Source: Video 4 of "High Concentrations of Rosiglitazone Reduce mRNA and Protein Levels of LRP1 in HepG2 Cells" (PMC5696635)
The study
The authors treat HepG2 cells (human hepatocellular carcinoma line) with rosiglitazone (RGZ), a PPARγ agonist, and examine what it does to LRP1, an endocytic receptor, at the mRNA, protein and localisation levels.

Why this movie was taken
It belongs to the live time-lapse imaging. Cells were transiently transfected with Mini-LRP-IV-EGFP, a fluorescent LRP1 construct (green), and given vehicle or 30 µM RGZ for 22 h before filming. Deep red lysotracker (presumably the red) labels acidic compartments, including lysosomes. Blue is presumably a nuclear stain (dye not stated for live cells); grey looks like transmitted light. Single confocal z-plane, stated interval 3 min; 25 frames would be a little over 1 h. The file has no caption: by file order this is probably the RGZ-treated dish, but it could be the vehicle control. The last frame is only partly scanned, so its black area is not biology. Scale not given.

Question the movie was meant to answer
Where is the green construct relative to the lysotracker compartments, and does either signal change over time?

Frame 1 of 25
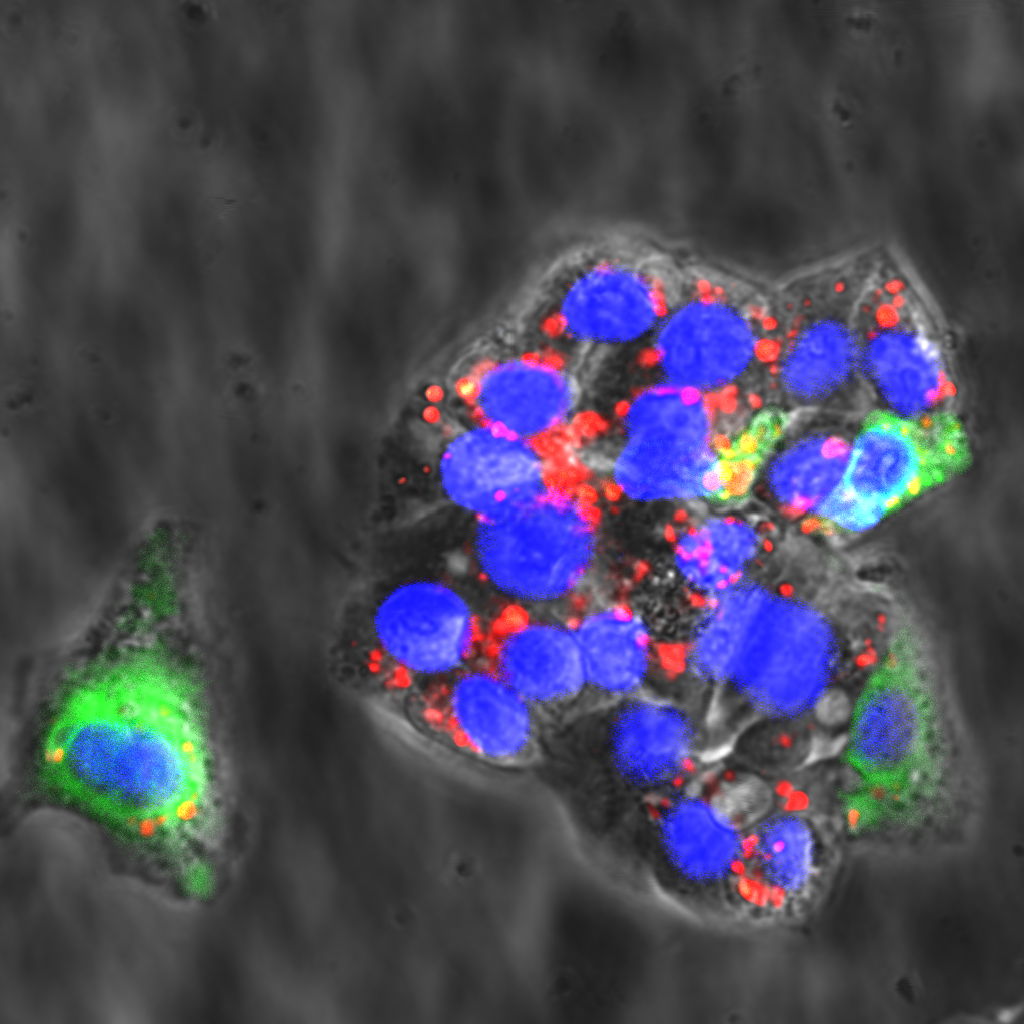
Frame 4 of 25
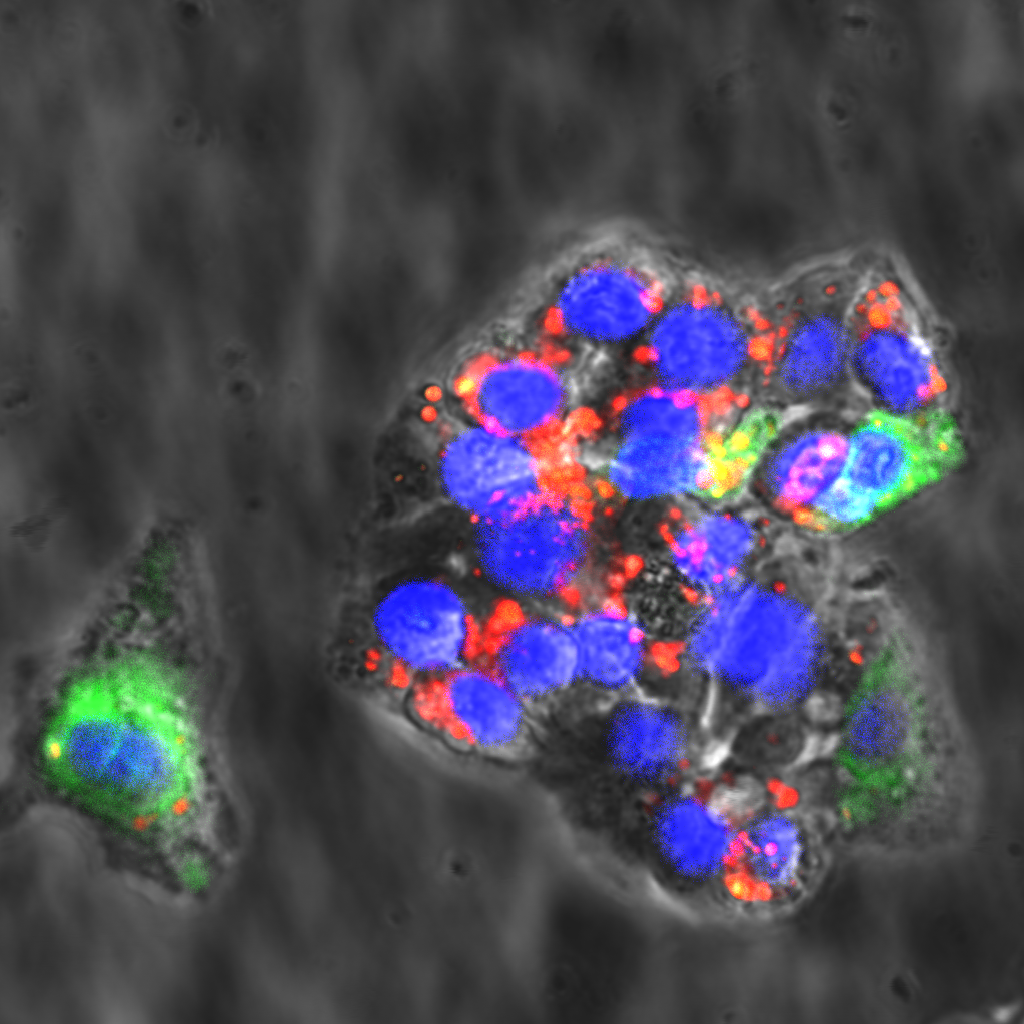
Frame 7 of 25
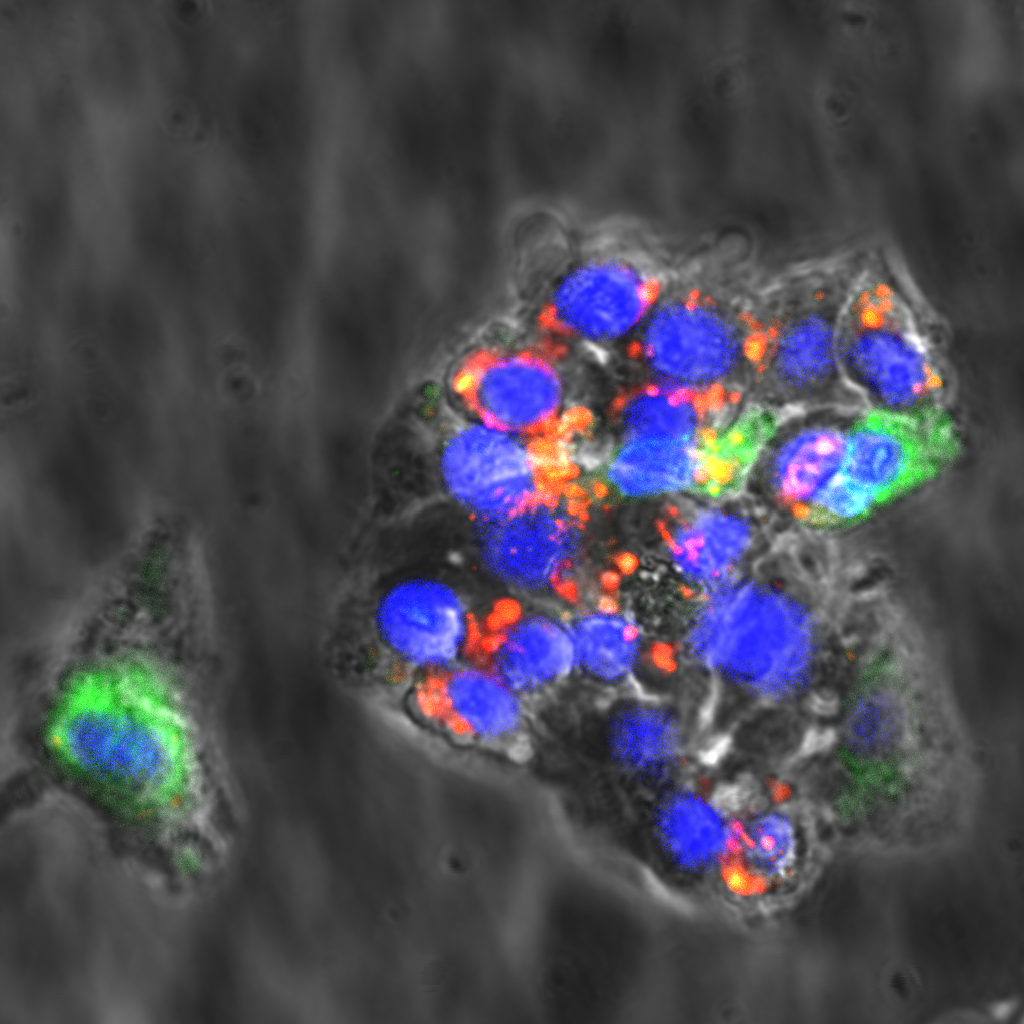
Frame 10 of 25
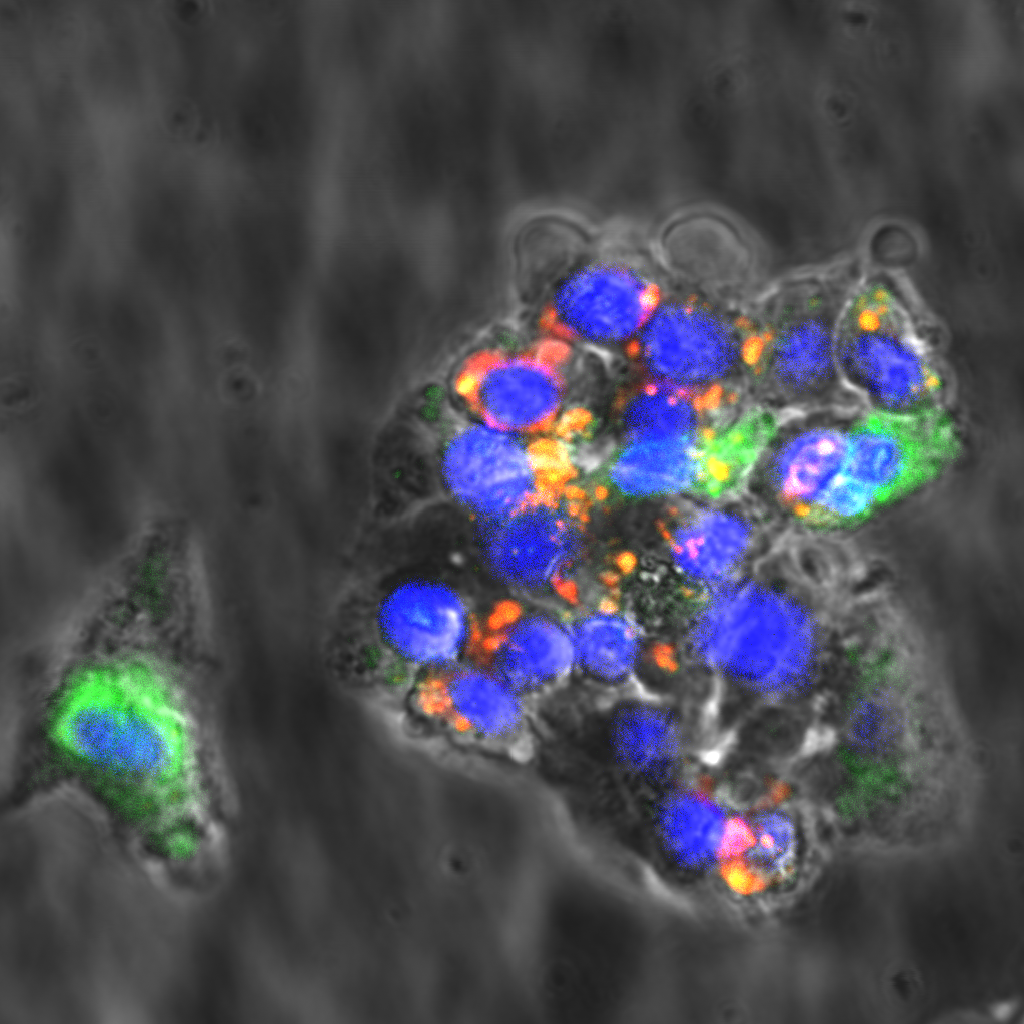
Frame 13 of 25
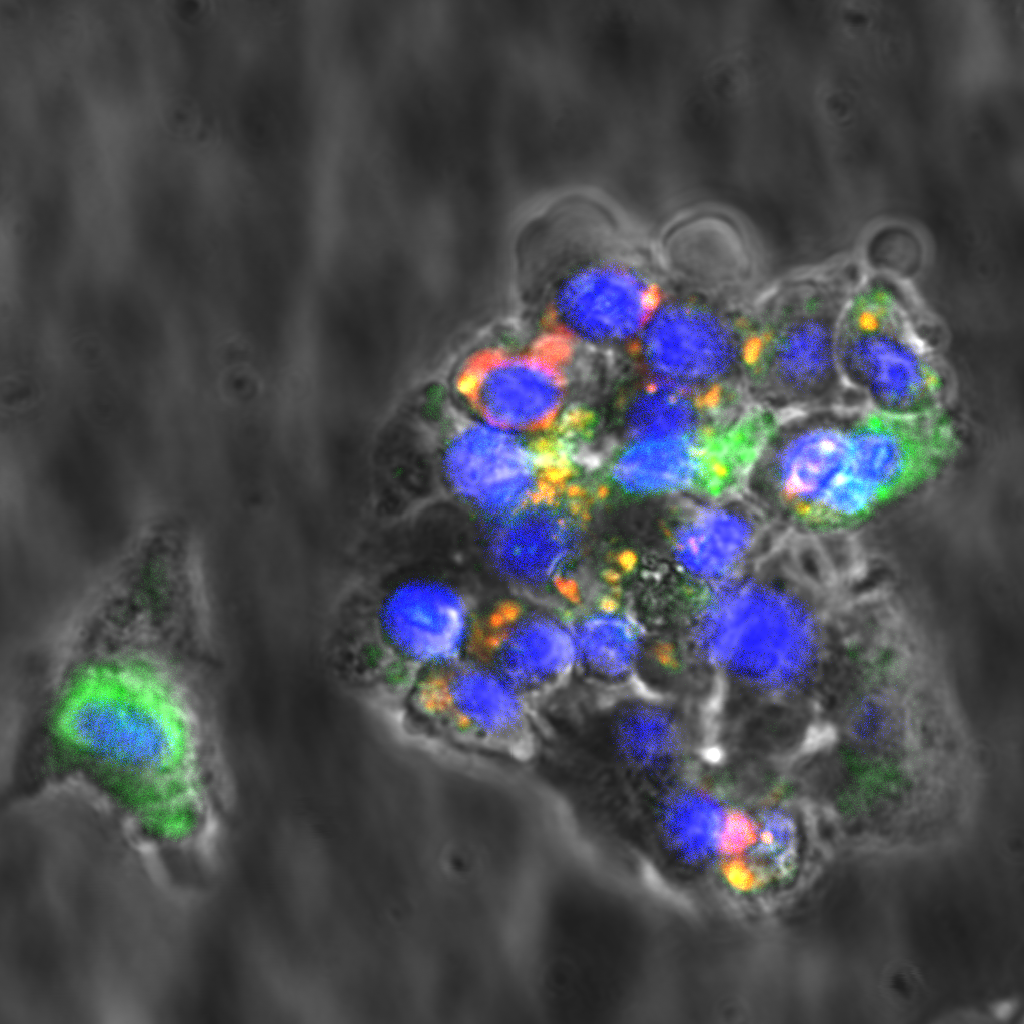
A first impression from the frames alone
Vesicles without obvious receptor expression exchange lysotracker for EGFP-channel signal in place. Seen: the same clusters keep their positions while they go from lysotracker-dominated through mixed to EGFP-channel-dominated. This happens in cells with no obvious construct expression. Known: EGFP is quenched by acid, and the notes cite photoconversion of LysoTracker Red to a green product. Inference: dye photoconversion is the leading candidate, with rising lysosomal pH, autofluorescence or weak undetected expression also possible. It matters because in transfected cells the same exchange would look like receptor reaching lysosomes.

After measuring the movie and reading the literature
Lysosome dye spots turn green without visible receptor
In one drug-treated and one untreated dish, most measured acidic spots in cells with no visible green-tagged receptor gain green signal while losing red during filming (41 of 52 and 28 of 42 spots gained green), so the rising red-green overlap cannot by itself be read as receptor reaching lysosomes; the cause, probably dye and light, was not tested.

The deciding tests cannot be run on these files: there is no dye-free dish, light series, spectrum or pH probe. What follows establishes a change of colour, not its cause.

In Video 4, 41 of 52 red objects away from nuclei and visibly transfected cells gained green, and 51 of 52 lost over half their red. Mean green rose from 0.9 to 53.5 while red fell from about 130 to 9; background stayed at zero. Re-segmenting red objects in each frame raised their green share from 0.01 to 0.63, in a shrinking set. Early gain is graded with starting red and vanishes when the maps are shifted; 93% of final green-spot pixels had been red, against 38% of cell pixels.

Fig. 4C identifies Video 4 as RGZ and Video 3 as vehicle. In Video 3, 28 of 42 red objects gained green, so neither drug nor visible receptor is needed. In-place change is not shown there: fixed-pixel correlations are zero or negative and the ring greens almost as much as the vesicles. Moving vesicles may explain the first; diffuse autofluorescence could explain the second.

Leakage of intact dye does not fit, since green is nearly absent when red is strong. Hidden EGFP unmasked by rising pH would have to lie behind most counted vesicles. The simplest account is a light-made product of the dye, which far-red dyes are known to form. Against it, gain does not match simultaneous red loss, 11 of 52 and 14 of 42 objects do not gain, and one cell loses its last red in a single frame without greening. Dye-sensitised autofluorescence is the main rival; nuclear stain conversion may add to the nuclear greening.

For the source paper, Fig. 4C reports Pearson values rising in both arms, read as receptor meeting lysosomes. In the area without visible construct I find a rise too: 0.14 to 0.69 (RGZ) and 0.09 to 0.51 (vehicle) by frame 11, though the vehicle value is only 0.22 far from transfected cells, and falls again later. Transfected areas also rise. A time-rise is thus not sufficient evidence of receptor delivery; it does not show that none occurred. Fixed-cell LAMP1 staining, blots and the time-zero difference are untouched. The passages read do not mention the greening. The enlarged control insets at 30 and 60 min appear exchanged.

The kind of artefact is known; the nearest paper opened is PMC11543600. Only the Deep Red case, unproven, is left as new.

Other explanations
1. Light-induced autofluorescence (oxidised flavin, lipofuscin), perhaps sensitised by the dye: ~25%. For: blebbing; green rise in ring and nuclei, strong in the Video 3 ring. Against: concentrated in formerly red pixels in Video 4, though dye-sensitised autofluorescence would be too. Not excluded.
2. Hoechst/DAPI photoproduct: ~8% for vesicles, likely part of the nuclear greening. For: documented blue-to-green conversion; in Video 3 blue in red objects exceeds the ring at f1 (13.4 against 8.9). Against: little blue excess in Video 4 (3.4 against 2.0).
3. Rising lysosomal pH unmasking weak or acquired EGFP: ~8%. For: acid quenches EGFP (established); red loss fits pH loss or leakage; weak expression cannot be ruled out. Against: would need hidden EGFP behind most counted vesicles in both dishes.
4. New receptor delivery to these vesicles: ~2%. Against: no visible starting signal; also in vehicle; in place in Video 4.
5. Display, drift or focus: ~2%. Against in Video 4: zero background, drift <=6.8 px, red and green change in opposite directions. In Video 3 movement up to 15 px limits the in-place test.

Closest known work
Nearest opened: PMC11543600, photoblueing of far-red dyes under ordinary confocal light biasing readouts. Same principle; other dyes, mostly read in an orange channel.
Nearest overall: Freundt et al. 2007, LysoTracker Red to a green molecule; seen only as reference 7 in PMC11543600, not opened.
Also opened:
- PMC6392149: Hoechst photoconversion gives false GFP signal in cells with no GFP. Same logic; nuclear dye.
- PMC4814926: cyanine dyes give blue-shifted forms; mainly two-photon, one-photon only at high dose.
- PMC4246133: UV-made green form of Hoechst.
- PMC7254985: LysoTracker Red bleaches quickly; passages read mention no green product.
- PMC12610399: blue-light green flash of nematode lysosome-related organelles; brief, spreading, endogenous.
- PMC12407279: time-lapse autofluorescence rise as a phototoxicity measure; tissue.
Left as new: only the suggestion that LysoTracker Deep Red does this, and that it bears on this paper's Fig. 4C. Ten open-access title and abstract searches found no such report.

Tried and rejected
- Bleed-through of intact dye: not supported, green ~1 at f1 while red >100.
- RGZ-specific effect: rejected as necessary, the vehicle movie shows it (28 of 42 objects); n=1 movie per arm and laser settings not known, so speed is not compared.
- One-for-one conversion: came out against; gain and simultaneous loss correlate negatively.
- In-place test in Video 3: came out negative; re-segmenting each frame shows greening of red objects but not in-place change, and follows a shrinking set.
- Between-object rank correlation: weak in Video 4 (0.33), absent in Video 3 (-0.01).
- Nuclear stain in vesicles: little blue excess in Video 4, some in Video 3.
- Video 3 Pearson depends on the mask: peak 0.67 (signal-bearing pixels), 0.51 (all without visible construct), 0.22-0.23 (far from transfected).
- Per-cell count: not made.

